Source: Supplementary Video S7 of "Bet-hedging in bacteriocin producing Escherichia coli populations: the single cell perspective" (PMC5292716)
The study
The authors use time-lapse microscopy to follow E. coli MG1655 carrying the operon for one of three colicins (A, E2 or E7; plasmid-encoded toxins against related bacteria) as they grow on agar pads, and examine colicin expression, cell length, division and lineages in individual cells.

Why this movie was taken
It is the colicin E7 strain in the induction experiments, for comparison with the same strain without inducer. Cells carry pBR322-ColE7 (colicin operon) and pUA66-ColE7, a low-copy reporter with gfpmut2 under the colicin E7 promoter, so green fluorescence stands for colicin expression. The M9 glucose agar pad contains 50 ng/mL mitomycin C, a DNA-damaging agent used as inducer. Single panel; green is apparently overlaid on a phase-contrast image (100x oil objective). Cells form a monolayer at 37 °C. Images were recorded every 10 min; the file has 38 frames, with no printed clock or scale bar.

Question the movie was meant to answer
With the inducing agent present, how do reporter fluorescence, cell shape and length, and division behave over time, and how do they vary between cells?

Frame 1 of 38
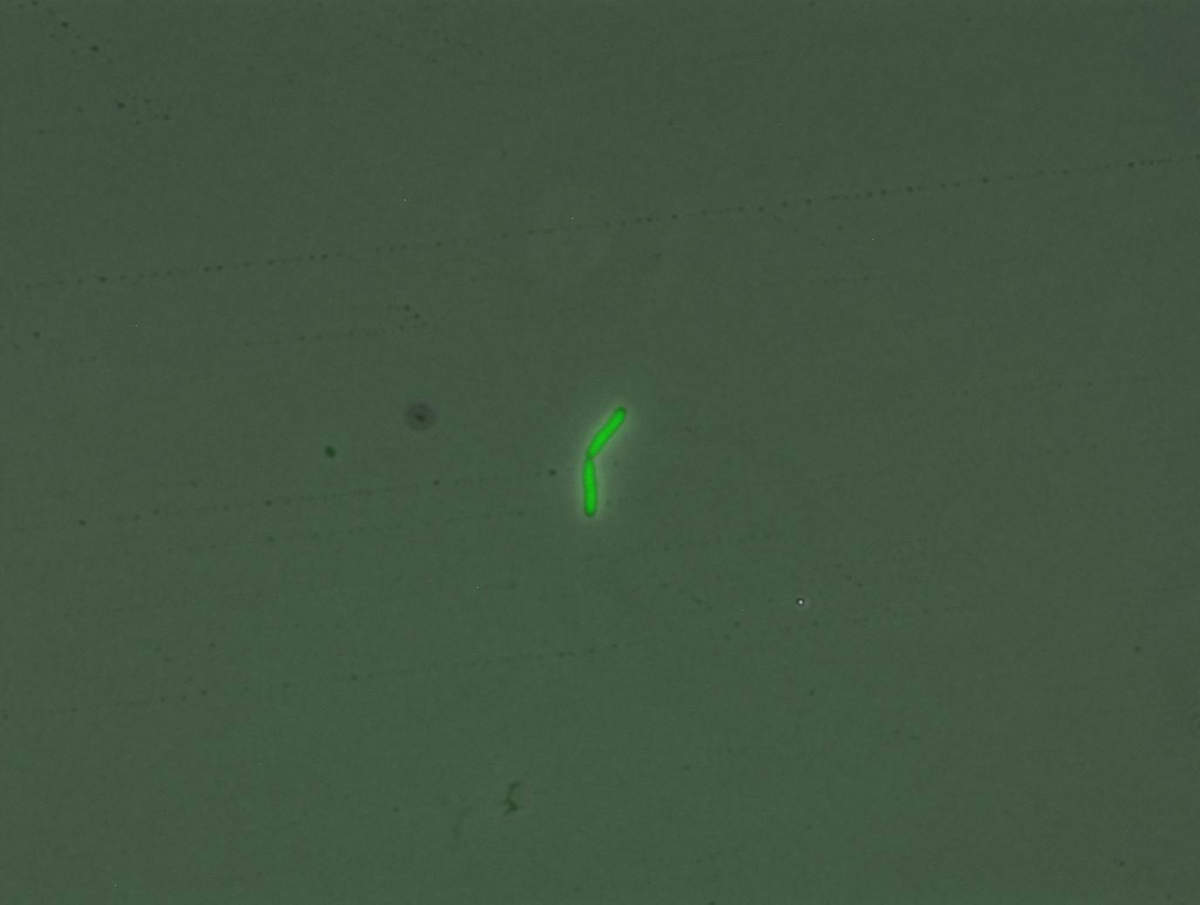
These E. coli cells carry a suicidal weapon, the colicin E7 operon, which in related work encodes a DNase toxin, an immunity protein that shields the producer, and a lysis protein that releases the toxin by breaking the producer open. LexA normally keeps the colicin promoter largely silent, with CsrA known to add a post-transcriptional brake on the lysis protein (PMC4353708). Mitomycin C in the pad crosslinks DNA; the damage should activate RecA, trigger LexA self-cleavage and so derepress the operon. The same SOS response makes SulA, which blocks FtsZ and can leave cells growing without dividing (PMC8123628). The experiment therefore tests colicin expression, elongation and survival together.

At the start, two rods of similar length lie end to end with a kink at their junction, probably sisters finishing or having just finished division, so septation was working until recently. Neither is an obvious filament. GFP from the colicin promoter already fills both cells evenly and at similar, unsaturated strength, as expected for a soluble reporter shared between sisters. That could mean early induction, or stable GFP and promoter leakage from before. Carry-over is quite possible, because the founder of the same strain on drug-free agar also starts GFP-positive. Both cells look intact, with no sign of lysis.

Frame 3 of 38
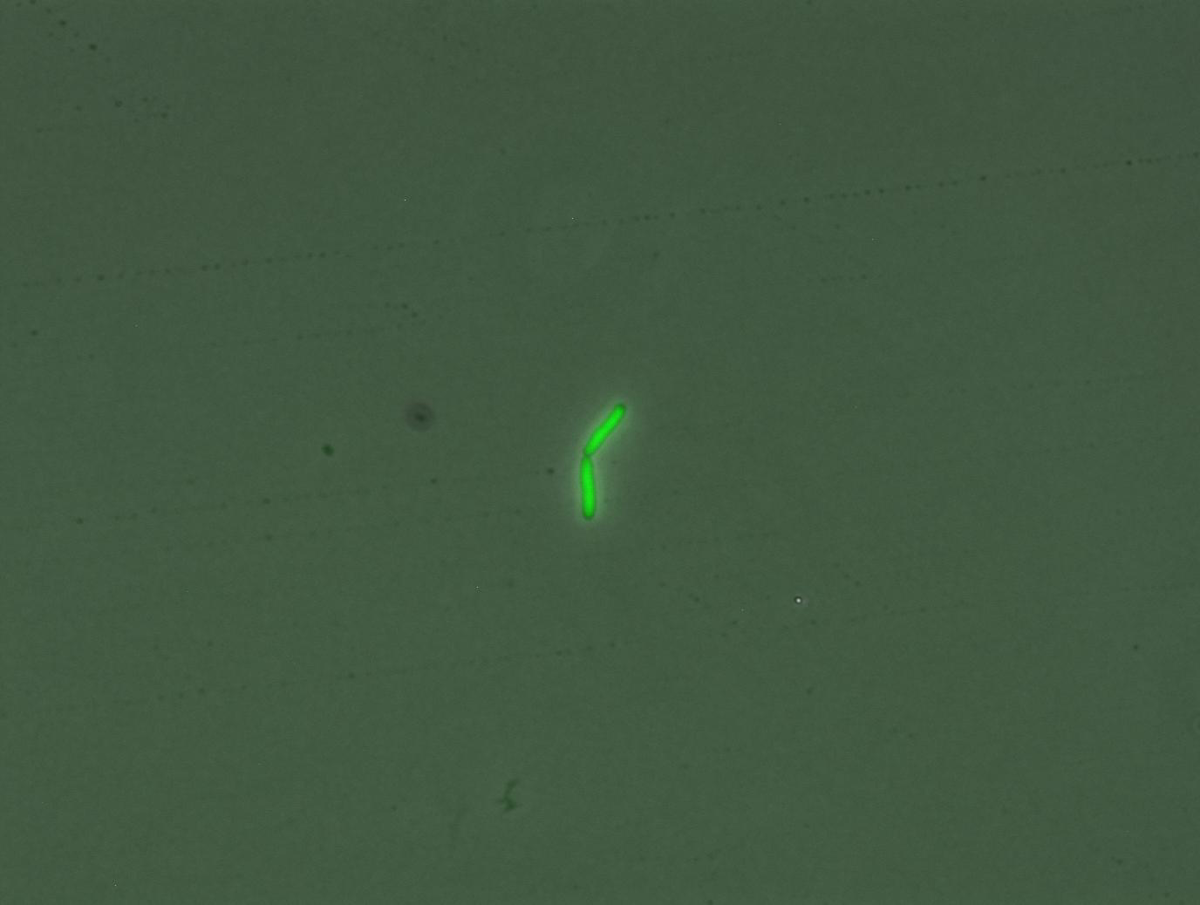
The pair is still growing and making envelope 20 minutes on, so whatever DNA damage mitomycin C has caused has not stopped metabolism. Together the rods gain less than a tenth in length and area while their width stays about the same, as expected for wall insertion along the sides of an E. coli rod. That is slow for glucose minimal medium at 37 °C, where doubling in about an hour is typical. The cells are probably still adjusting to the pad, though early damage could also slow them.

The sisters stay joined or touching at their kinked junction, and neither shows a new constriction. So soon after a division this is normal, and does not yet show SulA blocking FtsZ.

Colicin-promoter GFP holds level for the first 10 minutes and then rises by roughly a quarter by 20 minutes, in both cells alike and still below saturation. Promoter activity is therefore probably already increasing. Crosslinks must first stall replication or repair before RecA activates, and GFP must then mature, so this is fast; the cells may have met the drug for some time before imaging began. One step could also be a focus change. Neither cell has lysed.

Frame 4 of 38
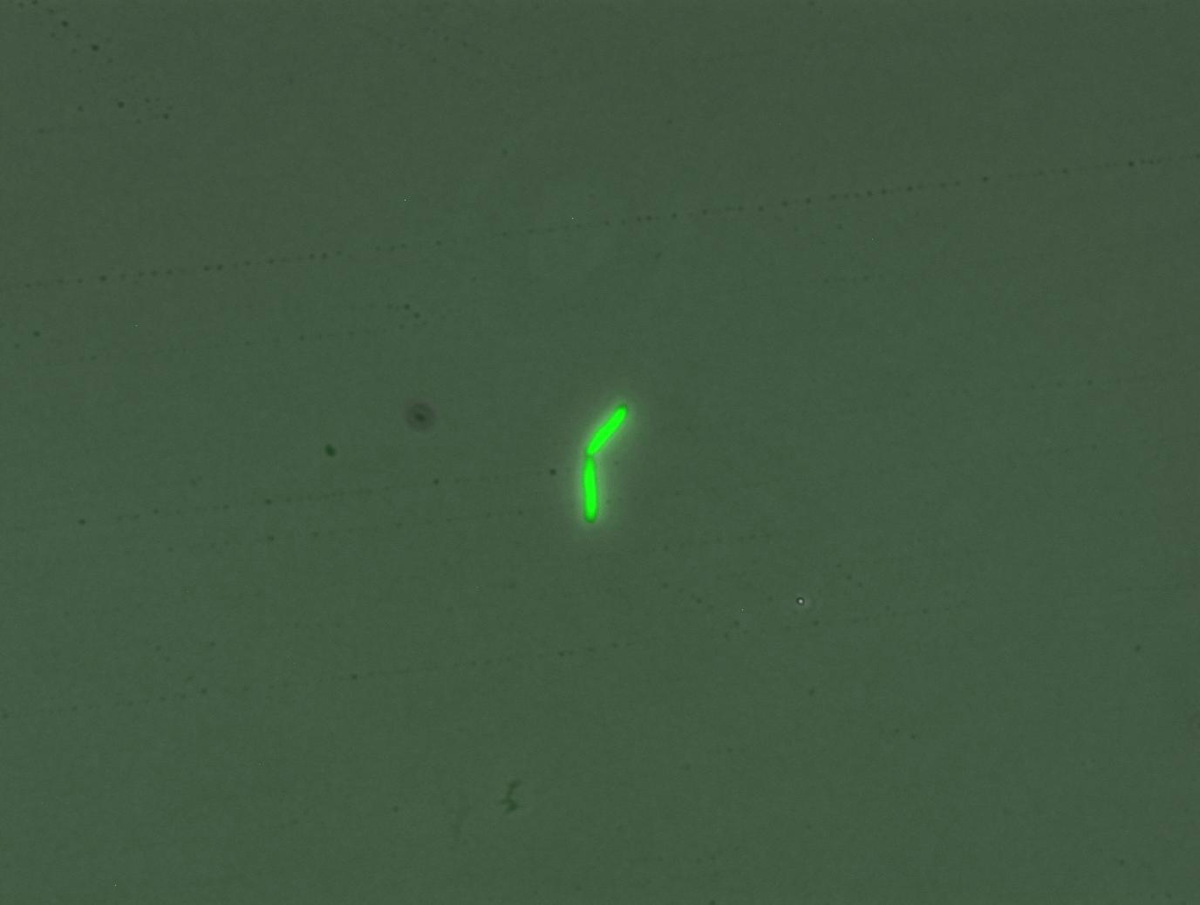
Both cells keep turning up the colicin promoter. By 30 minutes GFP climbs by about another third and first reaches display saturation, with a stronger glow around the rods, while the background hardly changes. A second successive rise makes a single focus slip at 20 minutes less likely, and fits mitomycin C damage activating RecA, LexA being cleaved and the promoter being freed; GFPmut2 matures within minutes, so it should follow closely. In related colicin E2 producers the response peaked no earlier than about 60 minutes after mitomycin C (PMC4353708), so these cells are early, perhaps because drug contact preceded the first image. The sisters brighten together, probably because they share the same exposure and a recently inherited state.

The reporter shows promoter activity, not toxin or lysis protein; CsrA can restrain translation of the latter in colicin systems. Consistent with that, both cells remain intact.

Growth continues, by only a few percent. The sisters stay in contact at the kink and neither constricts midcell, but they are still too short for this to show a SulA block.

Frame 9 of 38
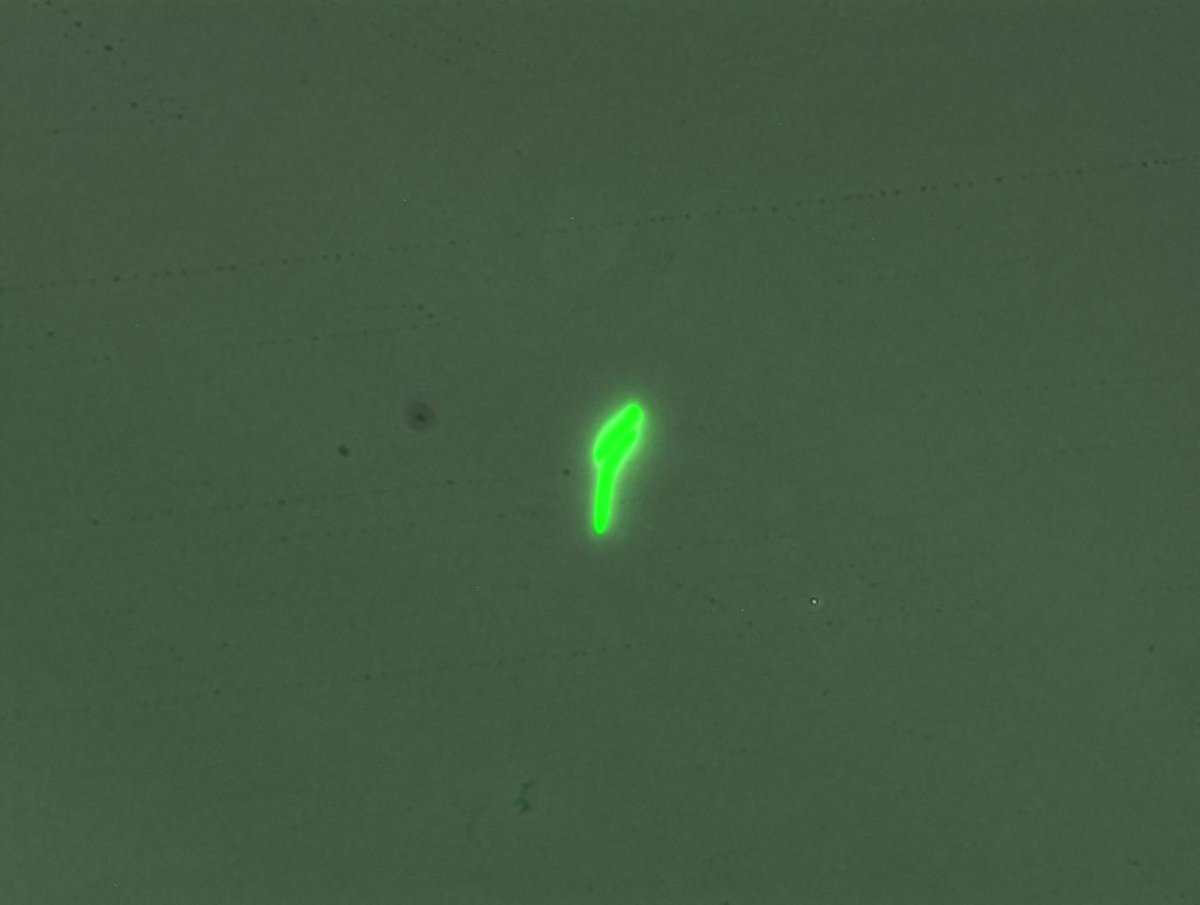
The two sisters now diverge in growth while both hold high colicin-promoter activity. GFP strengthens over the next two frames in both and then stays high, although the growing sister's free end slips back slightly from its peak by 80 minutes. This makes a focus change an unlikely explanation for the rise and fits LexA remaining cleaved while mitomycin C keeps damaging DNA. The signal is largely saturated, so a further increase or a difference between sisters would be hidden, and its glow makes the cells look wider than they are.

The sisters have finished separating. From about 50 to 60 minutes, the inner pole of one slips past its sister's and slides along her flank, bending slightly where they meet. Elongation probably drives this, as the growing cell pushes against its sister and the pad.

That sliding cell has lengthened by more than half since 30 minutes and is now about twice its starting length, so it is ready to divide. Its sister has gained only about a tenth over the whole 80 minutes and is barely growing. Both received the same exposure, so she may carry heavier damage. Neither visibly constricts by 80 minutes. SulA may be holding FtsZ back, but slow early growth could equally delay division. Both remain intact, so strong promoter activity has not yet led to lysis.

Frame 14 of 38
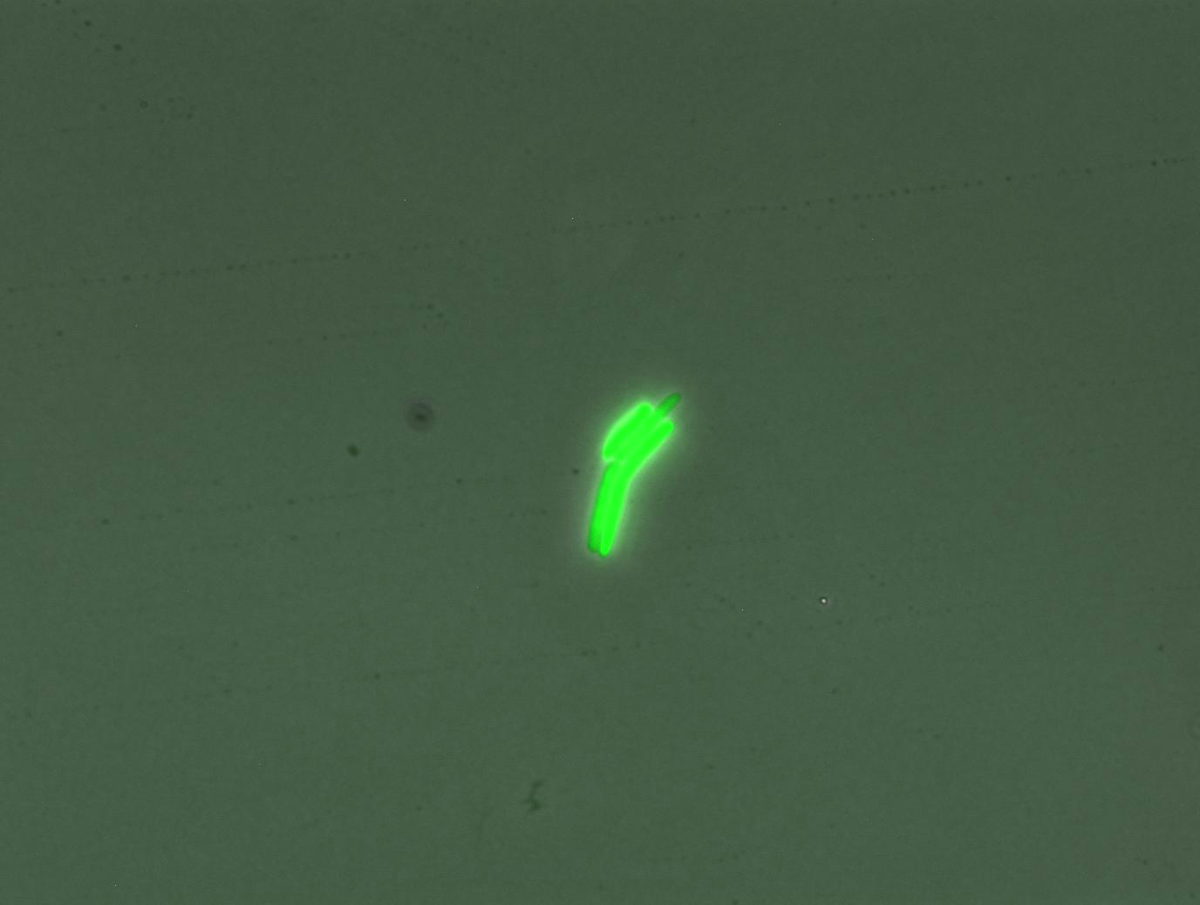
The growing founder has divided, so any SulA block on FtsZ is not complete, while its sister remains arrested. In phase contrast the long sliding cell splits at its bend by about 100 minutes, at roughly three times its starting length. One daughter then slides down beside the other and divides by about 130 minutes. That leaves four cells: the short non-growing founder on the flank, the long undivided daughter, and the two new rods, one projecting at the upper tip and one lying along the lower flank. The fast shift into parallel rows is sliding between separated, elongating cells, since growth alone would be too slow.

Colicin-promoter activity becomes uneven along this lineage. The upper tip has been dimming since about 100 minutes, and the outer lower rod is also weaker. These two dim rods are sisters, the products of one daughter, whereas the other daughter's cell stays brighter. The difference therefore probably arose at or after the first division, through unequal new synthesis, with growth diluting what was inherited. Glow from bright neighbours masks how dim the inner parts are. Both dim rods remain dark in phase contrast, which argues against lysis. The arrested founder stays saturated, as expected when no growth dilutes stable GFP.

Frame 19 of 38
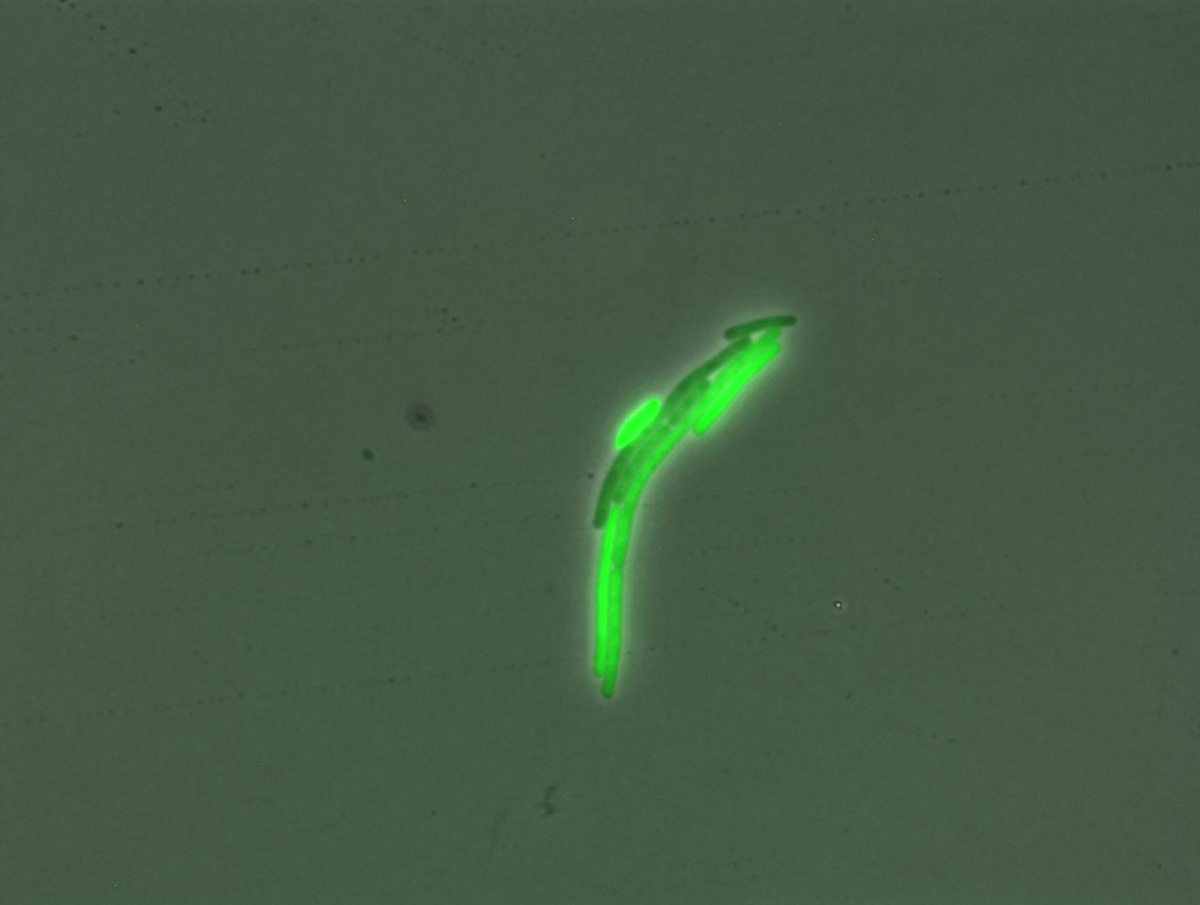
The growing founder's descendants are now proliferating, so SulA is not imposing a general division block at this mitomycin C dose. Between 130 and 180 minutes new poles and septa appear along the cluster, leaving about ten or eleven cells, and the colony's area roughly triples; most rods are not obvious filaments. Elongation and sliding draw them into a long, bent chain, and the projecting upper cell ends up angled across its neighbours.

Colicin-promoter output has become strongly heterogeneous. The dim upper cell and the dim cells emerging near the bend keep elongating and stay phase-dark, which weakens the earlier leakage explanation. They probably dilute stable GFP by growth while making little more, perhaps after repair restores LexA. By contrast, the short saturated cell on the flank, the founder that stopped growing, still does not lengthen; it may have stronger damage, and without growth it retains its GFP.

The states can also switch. In the lower pair the two rods keep their places side by side, yet from 170 to 180 minutes the dim one brightens by almost half while its bright neighbour, which has just formed a septum, fades. The first looks like fresh induction in a cell that had been diluting its reporter, the second like dilution after induction ends; a small focus effect may add. No cell visibly lyses.

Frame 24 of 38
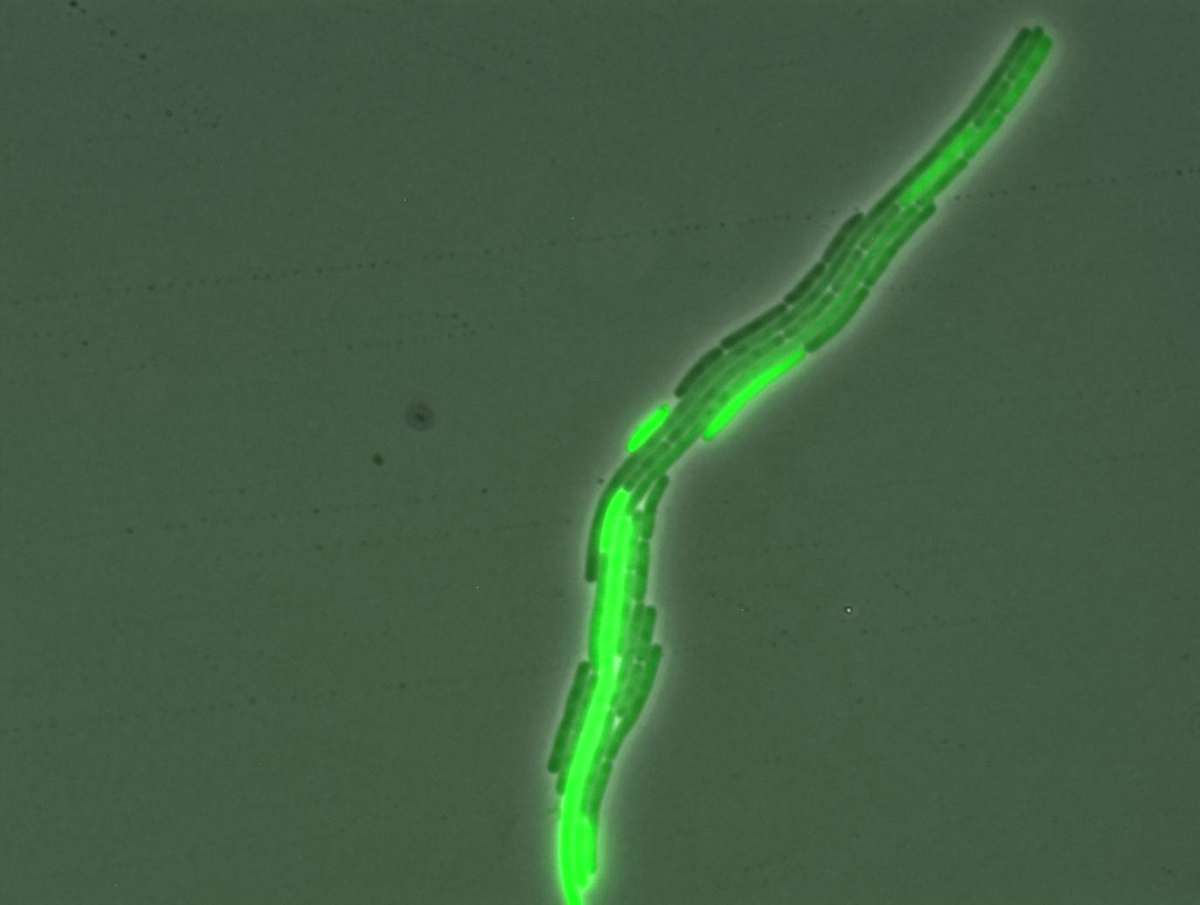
The colony now contains cells that proliferate with little reporter and cells in a high colicin-promoter state. Between 180 and 230 minutes, dim cells multiply into parallel files of short rods with clear septa, and cell area grows about three and a half fold, a doubling time near 28 minutes. The same strain on drug-free agar grows about as fast, so mitomycin C at this dose is not slowing the colony; the medium is evidently richer than the plain glucose case I cited.

The bright cells behave differently from one another. The arrested founder on the flank stays intact but does not grow, so it keeps its GFP. The upper arm's bright flank rod lengthens by only about a tenth, without visible division. In the lower arm, the rod that switched on near 180 minutes reaches saturation by 190 minutes and grows unbroken to about two, then about three dim-cell lengths by 200 minutes. That is consistent with SulA blocking FtsZ. By 220 to 230 minutes, however, phase contrast shows septa across this bright core too, so the block was probably temporary and high promoter activity does not prevent later division.

Near the upper tip, a previously dim region brightens at 230 minutes, possibly from fresh damage reinducing the promoter. No lysis is visible.

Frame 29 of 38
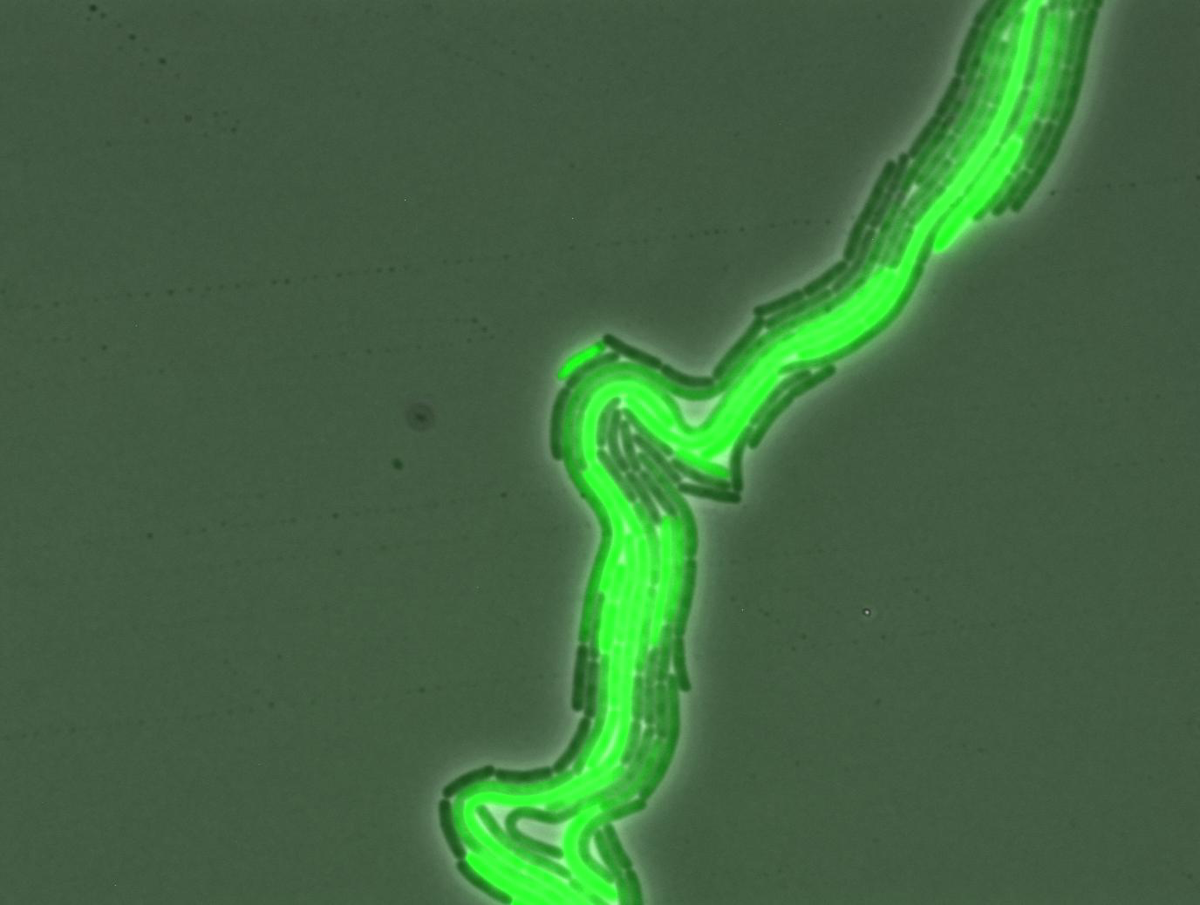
High colicin-promoter activity spreads along the colony core, in cells that differ sharply in division. Between 230 and 280 minutes, the upper arm gains a long, smooth bright thread, well over three dim-cell lengths, with no septum visible even in phase contrast. There LexA is probably still cleaved and SulA blocking FtsZ. Elongation should dilute GFP, so a thread that brightens as it grows must be making more. In the lower arm, by contrast, phase contrast shows septa at regular intervals across much of the bright core, with many cells there about as short as their dim neighbours. Promoter activity and division block are therefore not tightly coupled.

The late brightening in the upper arm persists and extends, and another flank rod there brightens from about 260 minutes, which supports fresh induction among dim cells' descendants. The older bright flank rod still does not clearly elongate; neighbouring rods light up beside it and join it to the core.

Growth along the files puts them under compression. From about 260 minutes they buckle at the old bend and in the lower arm, folding sharply and opening cell-free gaps. The arrested founder is carried outward, intact but not growing. No lysis is visible, though both ends leave view.

